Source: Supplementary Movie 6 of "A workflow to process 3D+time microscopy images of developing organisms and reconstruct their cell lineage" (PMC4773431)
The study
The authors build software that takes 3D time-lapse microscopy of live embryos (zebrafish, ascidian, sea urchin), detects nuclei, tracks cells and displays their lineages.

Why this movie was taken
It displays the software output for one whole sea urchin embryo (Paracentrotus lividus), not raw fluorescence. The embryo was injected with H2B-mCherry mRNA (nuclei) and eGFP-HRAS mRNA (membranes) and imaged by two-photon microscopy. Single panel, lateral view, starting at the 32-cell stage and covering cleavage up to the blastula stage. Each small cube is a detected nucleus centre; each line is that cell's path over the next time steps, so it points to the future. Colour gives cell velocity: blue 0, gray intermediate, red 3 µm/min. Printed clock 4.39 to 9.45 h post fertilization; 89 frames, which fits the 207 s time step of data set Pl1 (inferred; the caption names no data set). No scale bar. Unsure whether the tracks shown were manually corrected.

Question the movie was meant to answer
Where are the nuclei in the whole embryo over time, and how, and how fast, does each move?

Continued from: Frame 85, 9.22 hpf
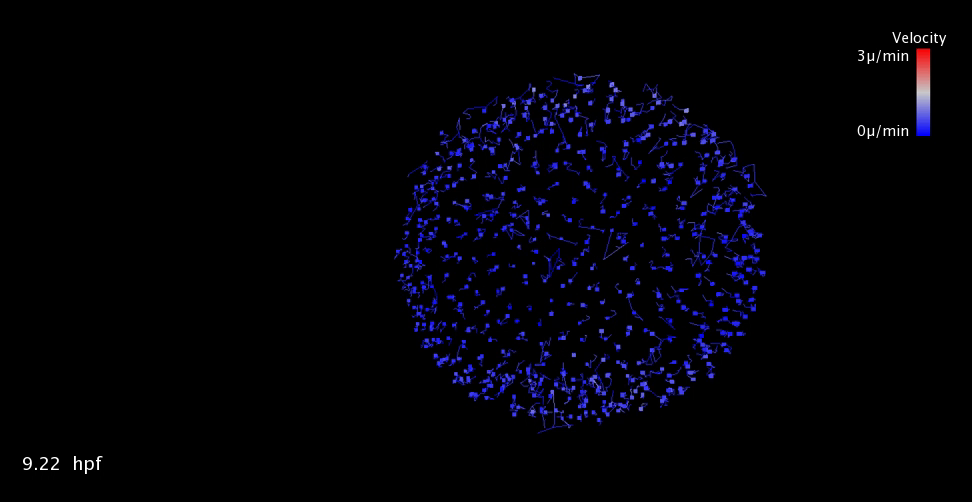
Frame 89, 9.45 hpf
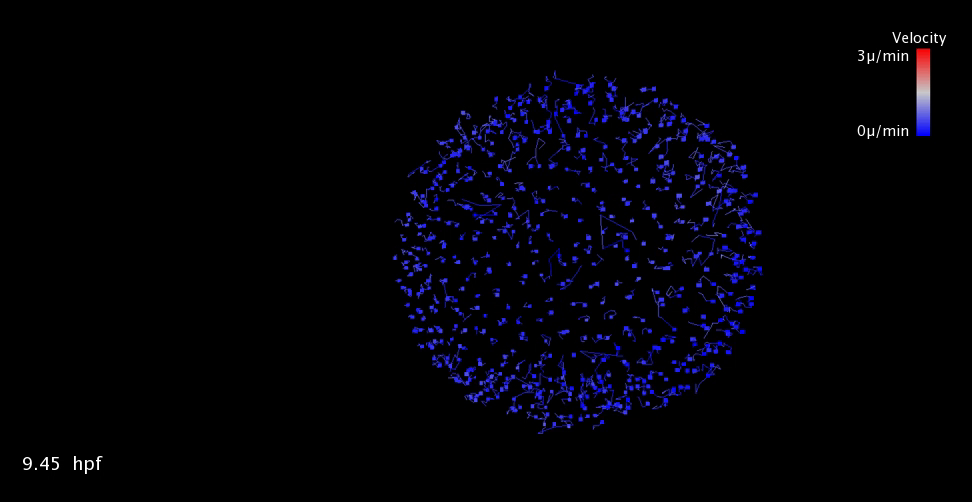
The embryo ends the movie as a blastula still dividing patchily. Vegetal-pole nuclei, slow during the earlier flank bursts, sped up together to just under 1 µm/min at 9.28 h and were slowing by 9.33 h, with little displacement in this view and no clear new pairs. Movement in depth, a local shift or velocity averaging therefore explains this better than mitosis.

Nuclei on the animal side of one flank also moved slightly faster, and a few rim nuclei moved outward by 9.33 h and back in by 9.45 h. The fluorescence recording of the same embryo shows a few cells with condensed chromosomes on that flank from about 9.2-9.3 h, so brief apical shifts for single divisions are a good fit. The count is about 475, so a complete tenth cleavage is not shown.

Paths extend beyond this last time point, and angular, forked ones on that flank suggest that division continues there. Nuclei remain in a shell of steady size, with no visible sign of ingression or gastrulation.

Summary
The embryo turns one store of maternal cytoplasm into a hollow epithelial ball by dividing without growing, so its nuclei multiply within a nearly constant outline. At 4.39 h the 32 blastomeres still form tiers of mesomeres, macromeres and micromeres. The sixth cleavage brings about 60 nuclei by 5.02 h, the seventh about 105-110 by 5.65 h, the eighth roughly 205 by 6.52 h and the ninth about 375-390 between 7.44 and 8.07 h. Sister nuclei facing us separate along the surface, adding cells to the wall and filling the early gaps between tiers.

Divisions become staggered, with activity in regional patches, and one vegetal flank leads the eighth, ninth and tenth rounds. As cells divide, nuclei move outward and later back, consistent with apical mitosis. A long, mostly slow interval follows the ninth cleavage, probably interphase. From about 8.3 h the tenth begins at the leading flank and continues cell by cell, so only about 475 nuclei are present at 9.45 h. The embryo is then a blastula with no visible ingression.

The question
The movie answers it partly. It clearly shows that nuclei lie in tiers at 4.39 h and in an increasingly crowded shell by 6.52, 7.44 and 9.45 h. Counts near 32, 60, 108 and 204 match the totals expected if the micromere lineage lags, so detection looks good early on; overlap makes later counts less certain. Most nuclei make short local movements below 1 µm/min rather than migrating; forked paths mark divisions. Faster patches reach 1.5-2 µm/min in the first three hours and about 1.2 afterwards, and animal nuclei approached 3 at 6.29 h.

Individual speed is less certain. Neighbouring nuclei share similar speed values, but those values barely follow the step-by-step displacement visible in this view, and the long steps of parting sisters are marked slow. The displayed speed may therefore be averaged among neighbours or over time, or include movement in depth. The vegetal pole is crowded, and long crossing paths at 7.44 and 8.64 h may be tracking errors.

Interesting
1. The nuclear shell widened by about a tenth during the sixth, seventh and eighth cleavages and less in the ninth, then drew in each time. This could be apical mitotic rounding and return. Confidence is moderate to good, because the membrane outline changes less than the nuclear shell in the eighth, although bulging of round cells contributes. Measure each nucleus's distance from the apical membrane, aligned to its own anaphase.

2. Cell cycles lengthen unevenly: cleavages followed at roughly 0.5-1 h intervals, but no complete tenth was seen in the two hours after 7.44 h. One flank starts early three times running. In five embryos of this species, cycles lengthened and daughters' cycle lengths did not follow their mothers' (PMC5133568), so the lead may be inherited timing rather than a faster local cycle. Compare corrected division times by region across embryos.

3. Neighbouring nuclei sped up together during the pause, including the vegetal pole at 9.28 h, without clear divisions. Local wall mechanics might cause this, but confidence is low because averaging or motion of the whole embryo is a strong alternative. Recompute speed per nucleus after subtracting rigid movement, then compare membrane shape with and without actomyosin inhibition.

